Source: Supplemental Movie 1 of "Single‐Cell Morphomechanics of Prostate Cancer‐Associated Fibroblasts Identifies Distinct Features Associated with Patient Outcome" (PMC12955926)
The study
The authors culture patient-matched cancer-associated fibroblasts (CAFs) and non-malignant prostate fibroblasts (NPFs) from prostatectomy tissue and compare their shape, size and mechanics, partly by real-time deformability cytometry (RT-DC).

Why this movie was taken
It illustrates RT-DC. It is a screen recording of the instrument software. Detached, unstained cells in methylcellulose buffer are pumped through a microfluidic chip with a 30 µm channel constriction on an inverted microscope with a high-speed camera. The sample label begins "186_CAF" and its ending suggests an untreated control; this is not stated in the caption. Large lower image: the wide channel (left) narrowing to the constriction (right), with a white box on the narrow part. Top left: an enlarged channel view, probably the boxed region. Top right: a black panel whose content is not explained. Side panels: settings and pumps (sheath 0.24, sample 0.08, total 0.32 µL/s). A "last change" counter runs from 359 to 397 s. No scale bar.

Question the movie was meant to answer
What do single suspended fibroblasts look like as they pass through the channel, and does their shape change?

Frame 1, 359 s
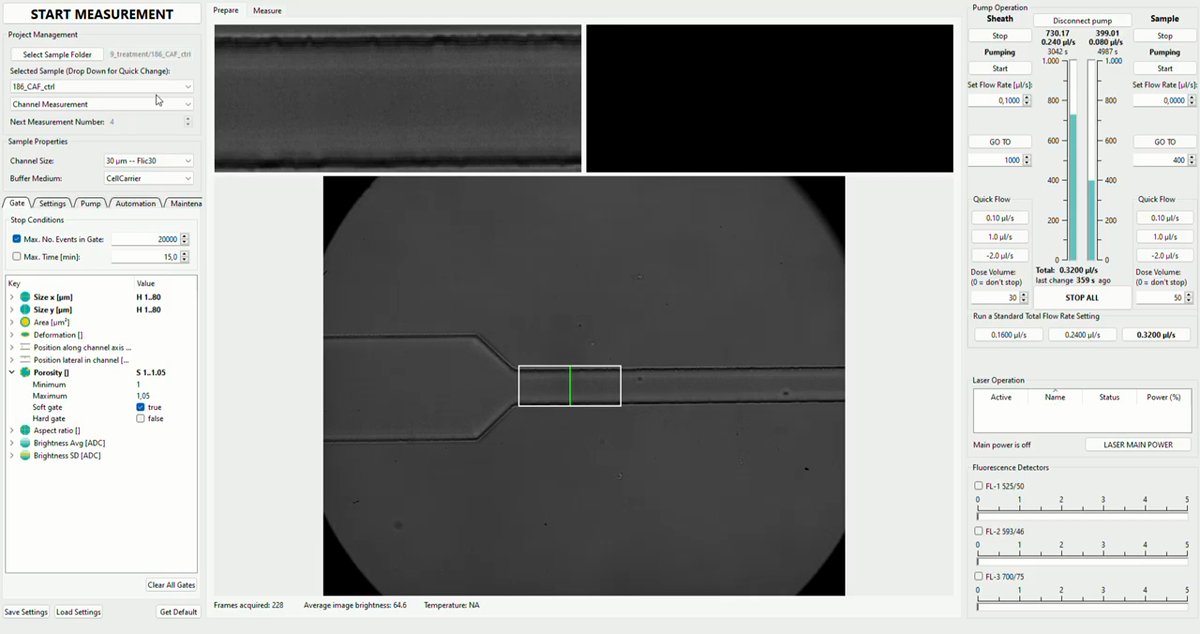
Prostate cancer-associated fibroblasts, if the sample label is read correctly, have been taken off their substrate and are being carried singly through a microfluidic channel. In culture, fibroblasts hold a spread shape through integrin adhesions and tensioned actin stress fibres. Once detached, they generally round up, and their shape then depends mainly on the contractile actomyosin cortex, with the cytoplasm and nucleus resisting deeper deformation.

The assay probes that resistance. Sheath fluid steers the cells toward the midline, and in the constriction the viscous methylcellulose buffer imposes shear and pressure gradients. In other RT-DC work these forces push round cells into a bullet shape without wall contact; softer cells deform more, though larger cells also feel more stress. At 0.32 µL/s through a roughly 30 µm square channel, fluid would move at about 0.3–0.4 m/s, so passage takes around a millisecond, probably too fast for active cytoskeletal remodelling.

At present, flow has been unchanged for 359 s, but no cell is recognisable in the enlarged channel view, only its two walls and empty buffer. A tiny speck in the narrow channel downstream cannot be identified as a cell. This is therefore the cell-free baseline, and it says nothing yet about fibroblast shape or stiffness.

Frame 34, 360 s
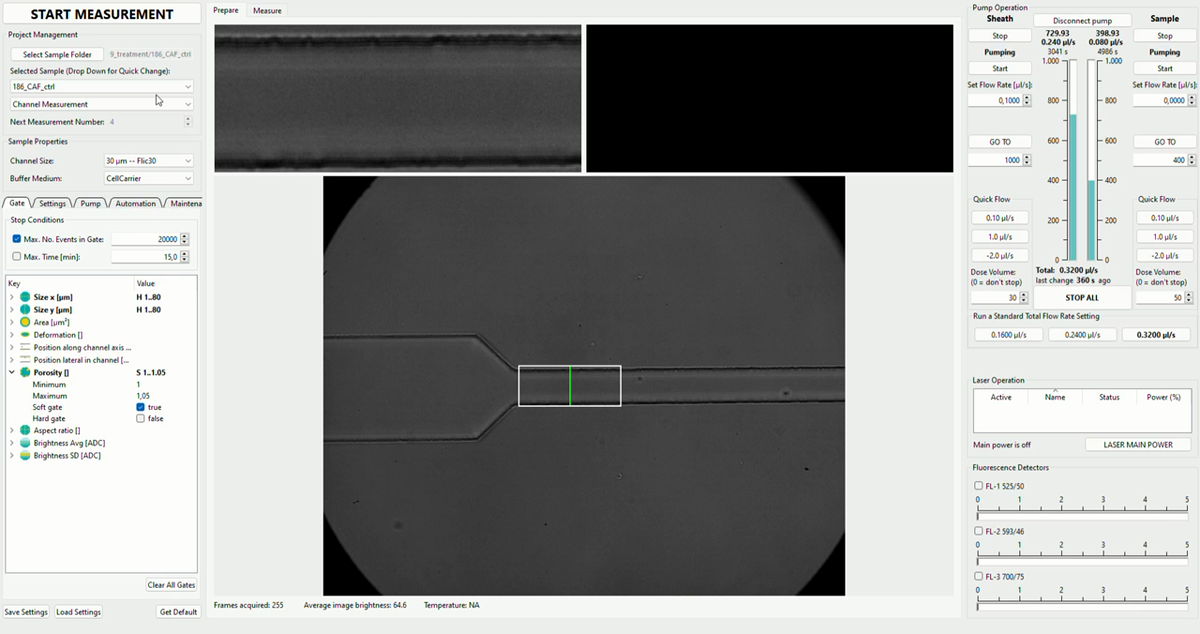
At least six suspended fibroblasts were carried into view during this second, so the suspension is arriving steadily. In the wide channel they are single, mostly rounded and close to the midline, about 13–23 µm across by the nominal 30 µm constriction, as expected if sheath flow focuses them and the cortex holds them round under the gentler stresses there. Not all are smooth: one large cell has an angular corner and another a rough edge with small projections, perhaps blebs or protrusions kept after detachment. The granular interior, visible without stain through refractive differences, probably reflects organelles and vesicles.

Near the end of the second one cell was at the inlet, its front just inside the constriction and its rear still in the taper. It measured about 20 by 15 µm along and across the flow, while the cell behind it was about 16 by 13 µm. Accelerating flow may already be stretching it, but these are different cells.

The display refreshes about 25 times per second while transit takes milliseconds, so most passages go unseen, and the empty view at 359 s need not mean a cell-free stream. The downstream speck never moves with the flow, so it is not a travelling cell.

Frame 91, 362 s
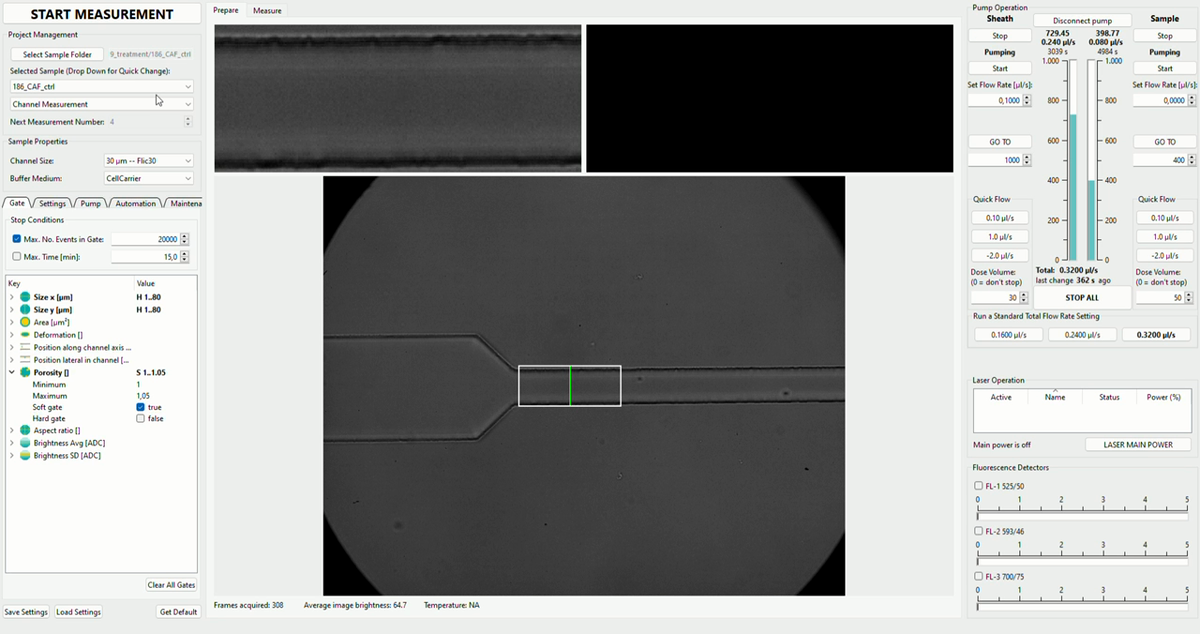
Fibroblasts are now seen inside the constriction, and most are stretched along the flow. At least seven were glimpsed there in these two seconds, between about 55 and 270 µm past the inlet. By the nominal channel width most measure about 18–21 by 13–15 µm, and a smaller one about 16 by 12 µm, with buffer on both sides, while single cells upstream remain close to round. Without wall contact, the load must come from the fluid, and passage is probably too brief for active remodelling. One cell about 200 µm along, roughly 19 by 16 µm, was only slightly elongated, so the response varies.

One fibroblast far along was a teardrop about 40 by 17 µm, its rear drawn into a long tail. Flow may have pulled out a soft rear, but a retraction tail kept after detachment is at least as likely.

Not all cells are single: near 362 s a cluster of three cells in contact was in the wide channel, either incompletely dissociated or stuck together in suspension. Nothing lodged at the taper. Different cells are being compared, so stiffness cannot be read from these shapes.

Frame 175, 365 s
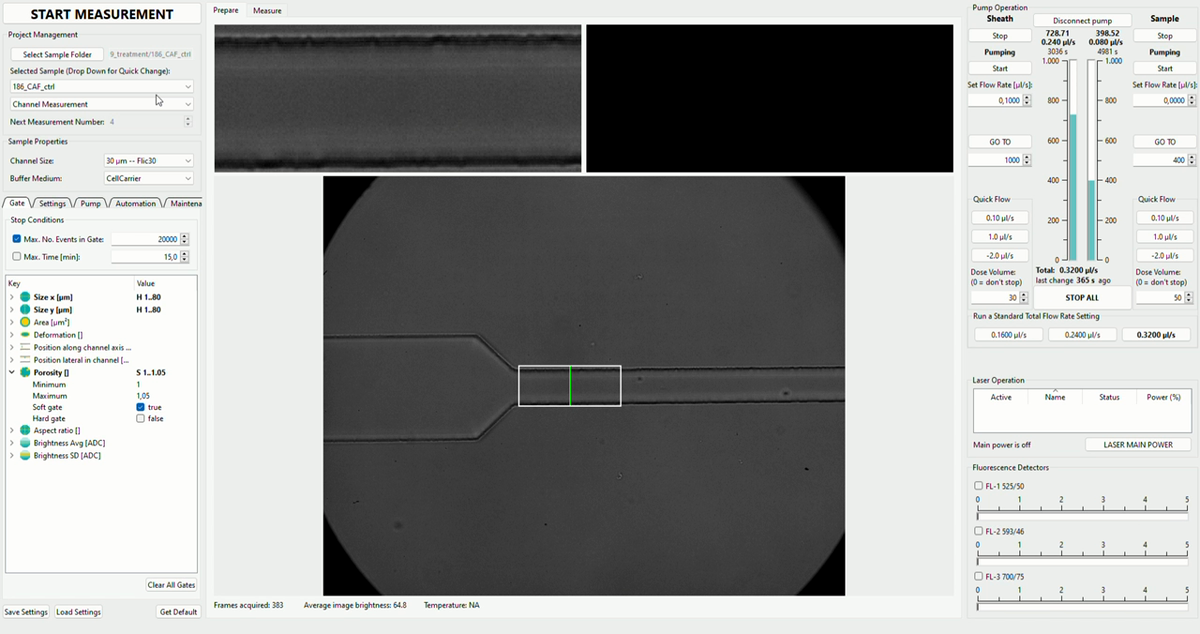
A very large fibroblast passed through the constriction near 363 s, about 30 by 21 µm by the nominal channel width, roughly 110 µm past the inlet. Its front was broad and blunt and its rear narrow, and a thin layer of buffer remained on each side. A cell filling this much of the channel should feel stronger shear than its neighbours. Its ratio of length to width, about 1.5, is nevertheless close to that of smaller cells, so it may be stiffer, or may have started with a different shape.

Two smaller cells about 190–225 µm along were drawn out to about 17 by 11.5 and 21 by 12 µm, while most cells upstream were closer to round. Twice, a large and a small cell arrived one behind the other in the wide channel, and once three came close together, so cells do not always enter alone.

A recording of this sample begun about a minute earlier counted nearly 300 events per second at the same flow rates, some of them fragments. Several hundred cells therefore probably passed here, of which the display caught only a few. The taper stays clear, with no sign of lodging.

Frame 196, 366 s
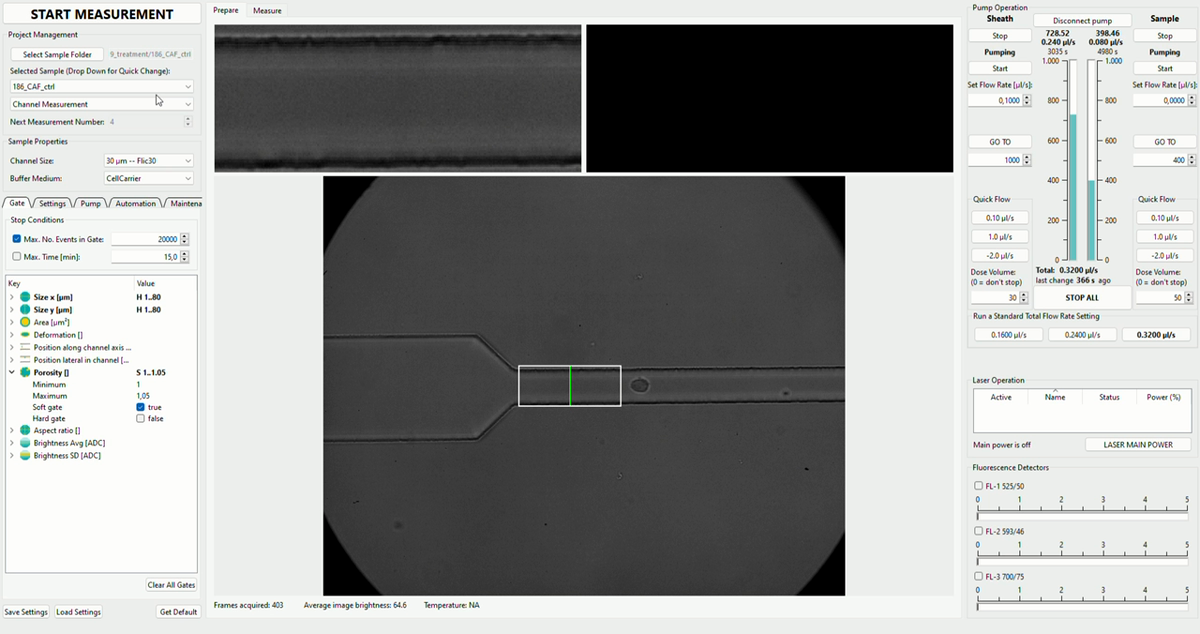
Stretched fibroblasts inside the constriction and rounder ones upstream are caught at the same instants within this second, so a fluctuation in pumping cannot explain the contrast. At least nine different cells came through. At one moment two were inside, about 17 by 11 and 18 by 13 µm by the nominal channel width, while a third just before the inlet was rounder, about 17 by 14 µm. Shortly afterward an egg-shaped cell just inside the constriction measured about 20 by 14 µm, its narrower end trailing and clear buffer on both sides. The last, about 105 µm further in, is smaller, about 16 by 12 µm, yet almost equally elongated.

Without wall contact, the stretching must come from the fluid. In HL60 cells followed individually by RT-DC, deformation peaks right at the inlet, falls, then rises again toward a bullet shape (PMC6346011). The egg-shaped cell could be near that peak, but its blunt front and narrow rear are the reverse of a bullet. A tail or oval shape present before entry could contribute, since one cell upstream already carried a small projection.

The black panel shows the egg-shaped cell's segmented silhouette.

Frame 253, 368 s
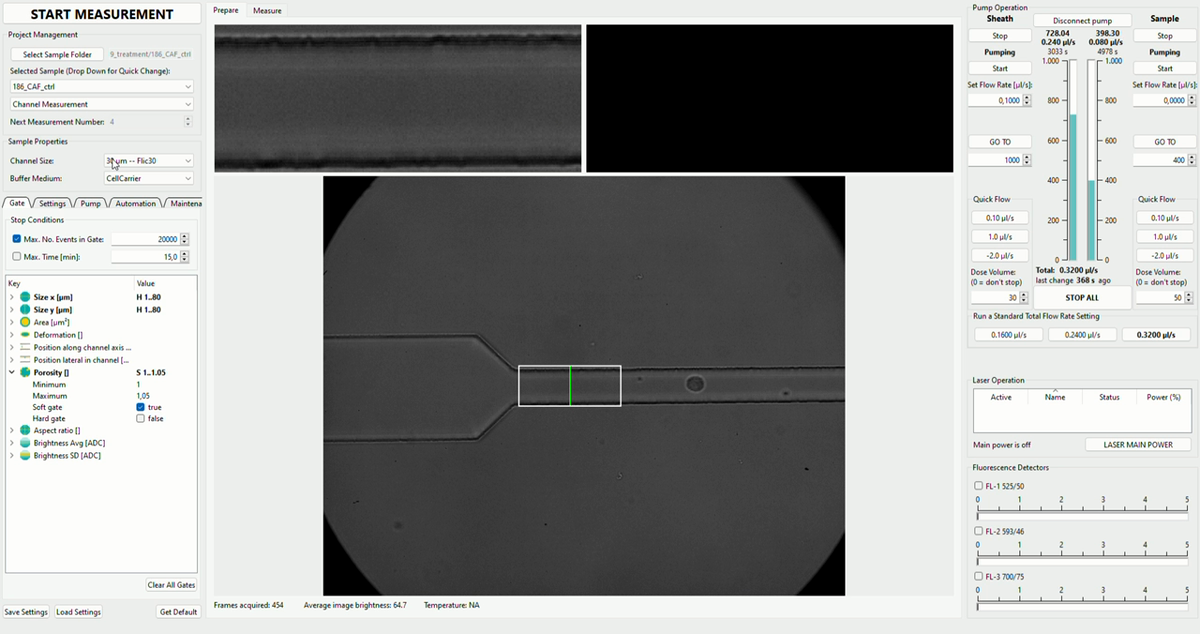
Fibroblasts respond unevenly inside the constriction during these two seconds. One about 25 µm past the inlet was about 18 by 13 µm by the nominal channel width, and another far along was about 18 by 12 µm, both stretched along the flow. The cell now about 155 µm in is nearly round, about 15 by 13 µm, close to the midline and clear of both walls. Its cortex and interior may resist flow better, or it may have recoiled from inlet stretching; in other RT-DC work deformation falls after the inlet before rising again (PMC6346011). Different starting shapes could also explain it, so being inside the constriction does not by itself produce obvious elongation.

Not every body is an intact single cell. Two cells in contact were in the wide channel with a body of about 6 µm just ahead of them, too small for a whole fibroblast and probably a shed bleb or fragment. Later a pale, ragged, strongly elongated body nearly 40 µm long went through far downstream; it looks like a damaged cell or debris, and its shape should not be read as softness.

The fixed specks in the narrow channel are not travelling cells, and nothing has lodged.

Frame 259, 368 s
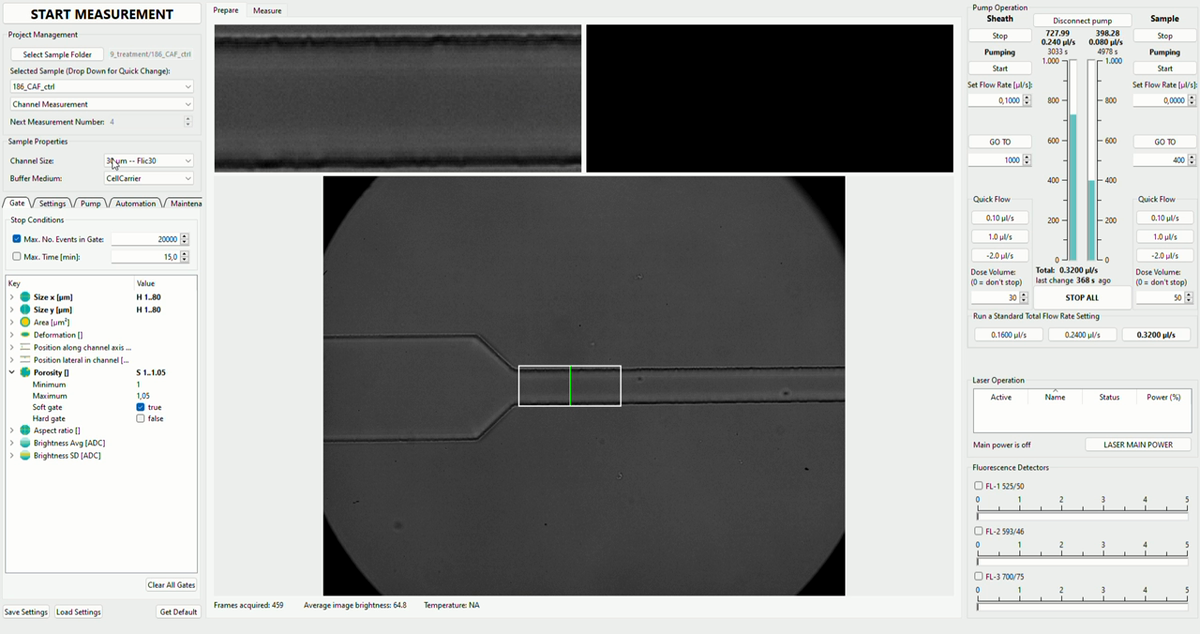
Not every body in this suspension is an intact round fibroblast. A ragged body about 38 by 17 µm, judged by the nominal channel width, was carried through the constriction, with a narrow trailing end and a lobe jutting from one side of its front. It cleared both walls and was gone at the next look, so it did not lodge.

Flow alone should deform a single centred cell roughly symmetrically about the channel axis. This lopsided outline therefore probably existed before entry: a damaged or dying cell, a cell keeping protrusions or matrix after detachment, or a small clump. Its faint, thin-edged interior favours a leaky cell that has lost cytoplasm, but without a viability dye this is a guess. Its elongation should not be read as softness; the porosity gate of 1–1.05, which in RT-DC usually rejects rough outlines, would probably exclude it.

At the same moment another fibroblast, about 14 µm across and nearly round, was in the wide channel, again showing the shape expected before the strongest stress.

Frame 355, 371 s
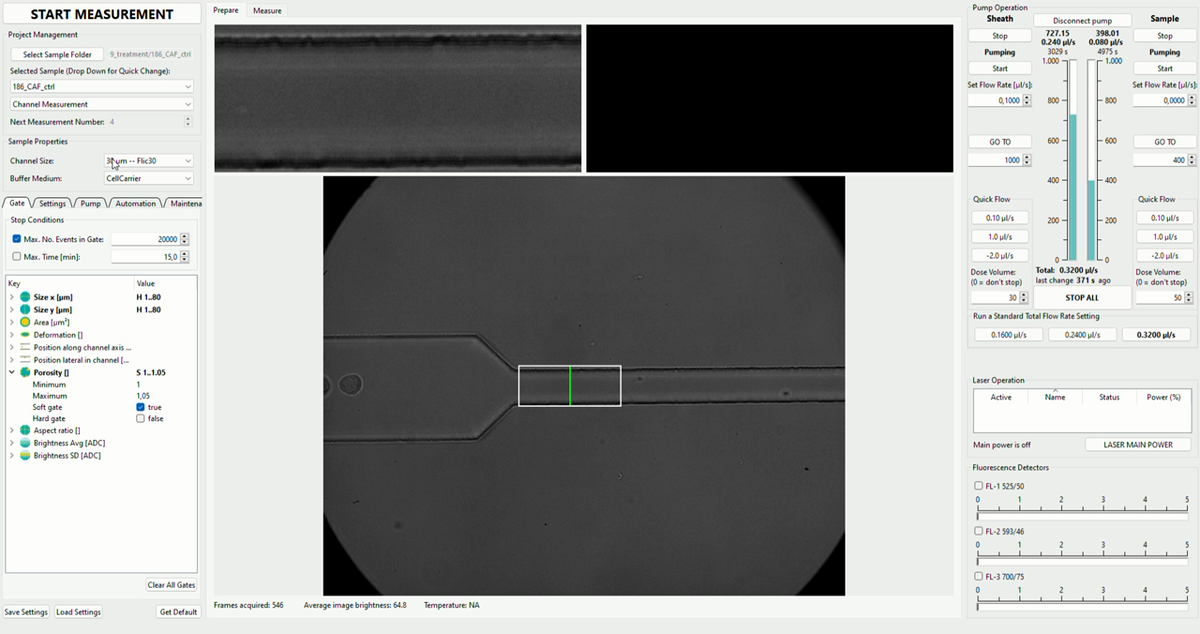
A multicellular aggregate squeezed through the constriction near 370 s, the first body seen here to fill it from wall to wall. It was about 115 µm long by the nominal channel width, several large cells pressed and overlapping, with a rear cell joined to the rest by a stretched strand. The fibroblasts were probably incompletely dissociated, or stuck together through cadherins or remaining matrix; the movie labels neither. Unlike the single cells, this clump may be compressed by the walls, so its shape does not report flow-induced deformation. It was gone at the next look, so cells and strand yielded enough to pass.

Single fibroblasts went through before and after it. One about 150 µm past the inlet was drawn out to about 21 by 11 µm, another near 40 µm in was about 15 by 12 µm, and a later one about 20 by 15 µm, all with buffer on both sides.

Upstream, four rounded cells came close together, and two are now almost together in the wide channel. The leader is nearly round, about 18–20 µm across; the follower is cut off by the view. A clear gap separates them, which argues against a tightly adherent doublet.

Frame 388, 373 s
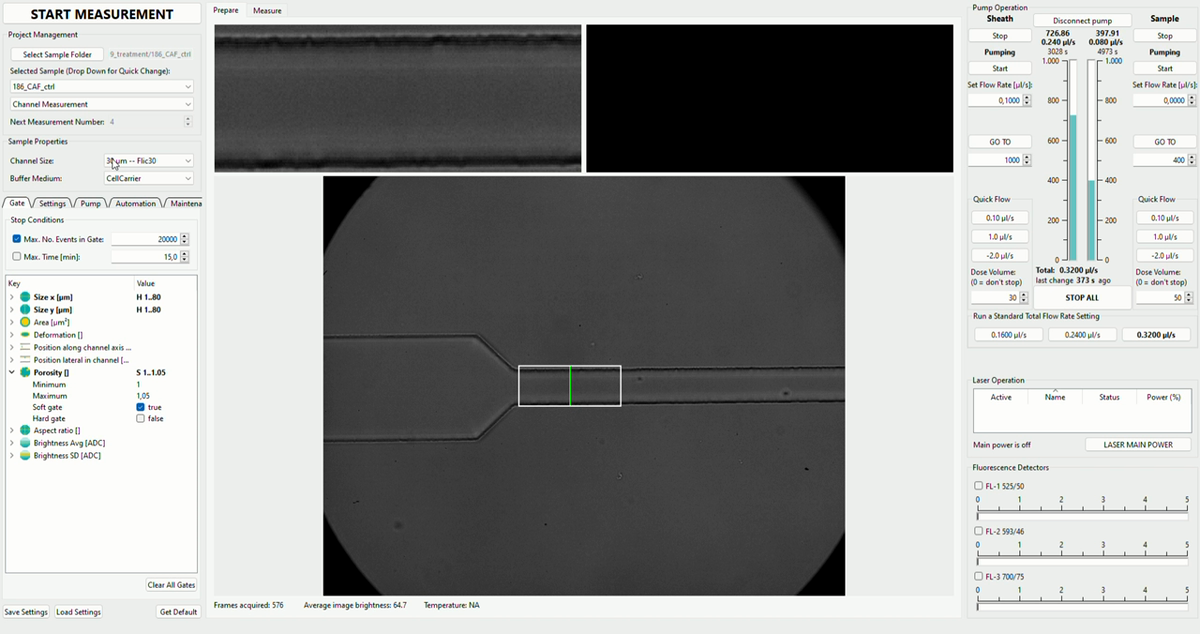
Fibroblasts are arriving in close groups as well as singly. Just after the 371 s pair, two more cells were in contact in the wide channel, one about 24 µm across and a smaller one ahead of it, and later two cells of about 14 µm touched side by side. They may be weakly adherent doublets or neighbours brought together by focusing; whether the accelerating flow pulls them apart was not seen.

Inside the constriction, about 105 µm past the inlet, a different cell was moderately stretched, about 16 by 12 µm by the nominal channel width, at the same moment as the two rounded 14 µm cells upstream. Another, just before the inlet, was about 19 by 14 µm while the cell behind it was about 17 by 15 µm. Cells may therefore begin to elongate while the flow is still accelerating in the taper, before they meet the steady shear of the narrow channel. In HL60 cells, too, deformation peaks right at the inlet (PMC6346011).

Upstream cells are not all perfect spheres. One about 23 by 18 µm already had a narrower rear well before the taper, perhaps a retracting protrusion. The channel cleared each time, with no sign of sticking.

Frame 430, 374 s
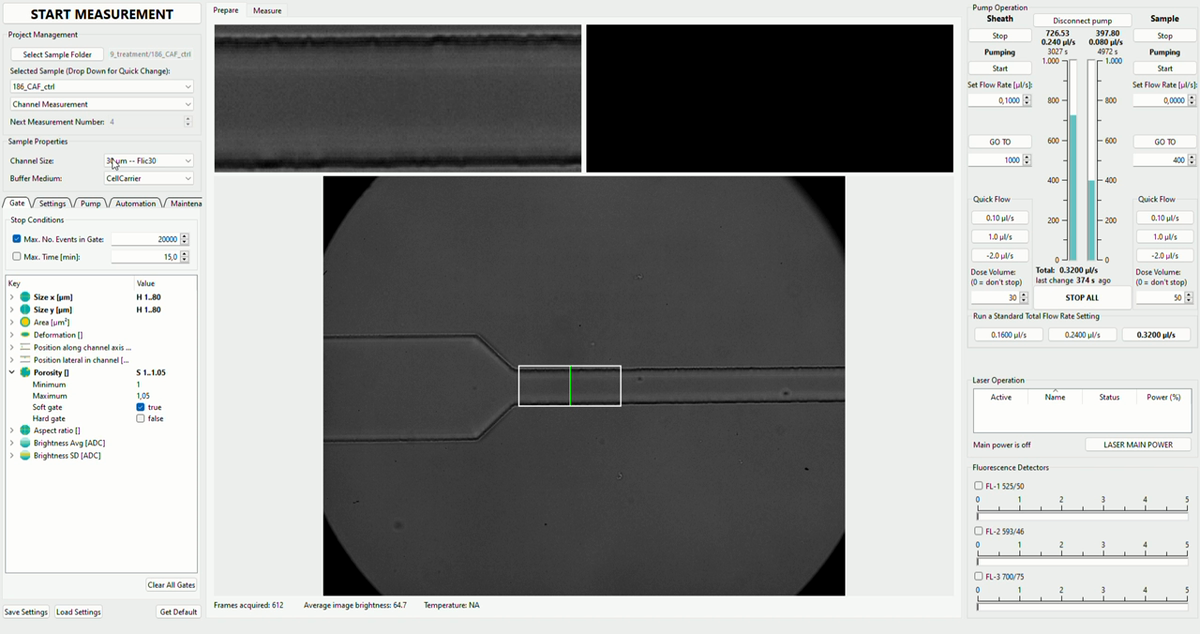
Two fibroblasts were caught together inside the constriction, both stretched along the flow. By the nominal channel width, the leading cell is about 19 by 13 µm and the smaller follower about 15 by 10 µm, with buffer between them and the walls. The follower is near the inlet and the leader some 50 µm further on, yet their elongation is similar. The smaller cell should feel less stress, so it may be softer, or still carry more inlet stretch. Several other single cells here were also elongated, from about 20 by 15 to 17 by 11 µm. The nearly round 368 s cell argues against motion blur as the main cause.

Much of what passed was not single intact cells. Two pale, linked bodies at the inlet were probably leaky or dying. A cell about 30 µm across came with two smaller ones stuck to its front, and three cells joined in a row, about 50 µm long, went through the constriction. A dark, frayed, branching body about 55 µm long also passed, probably matrix or remains of broken cells. Incomplete dissociation and cell death during detachment could explain these.

Such bodies should not be counted as deformed fibroblasts. None lodged.

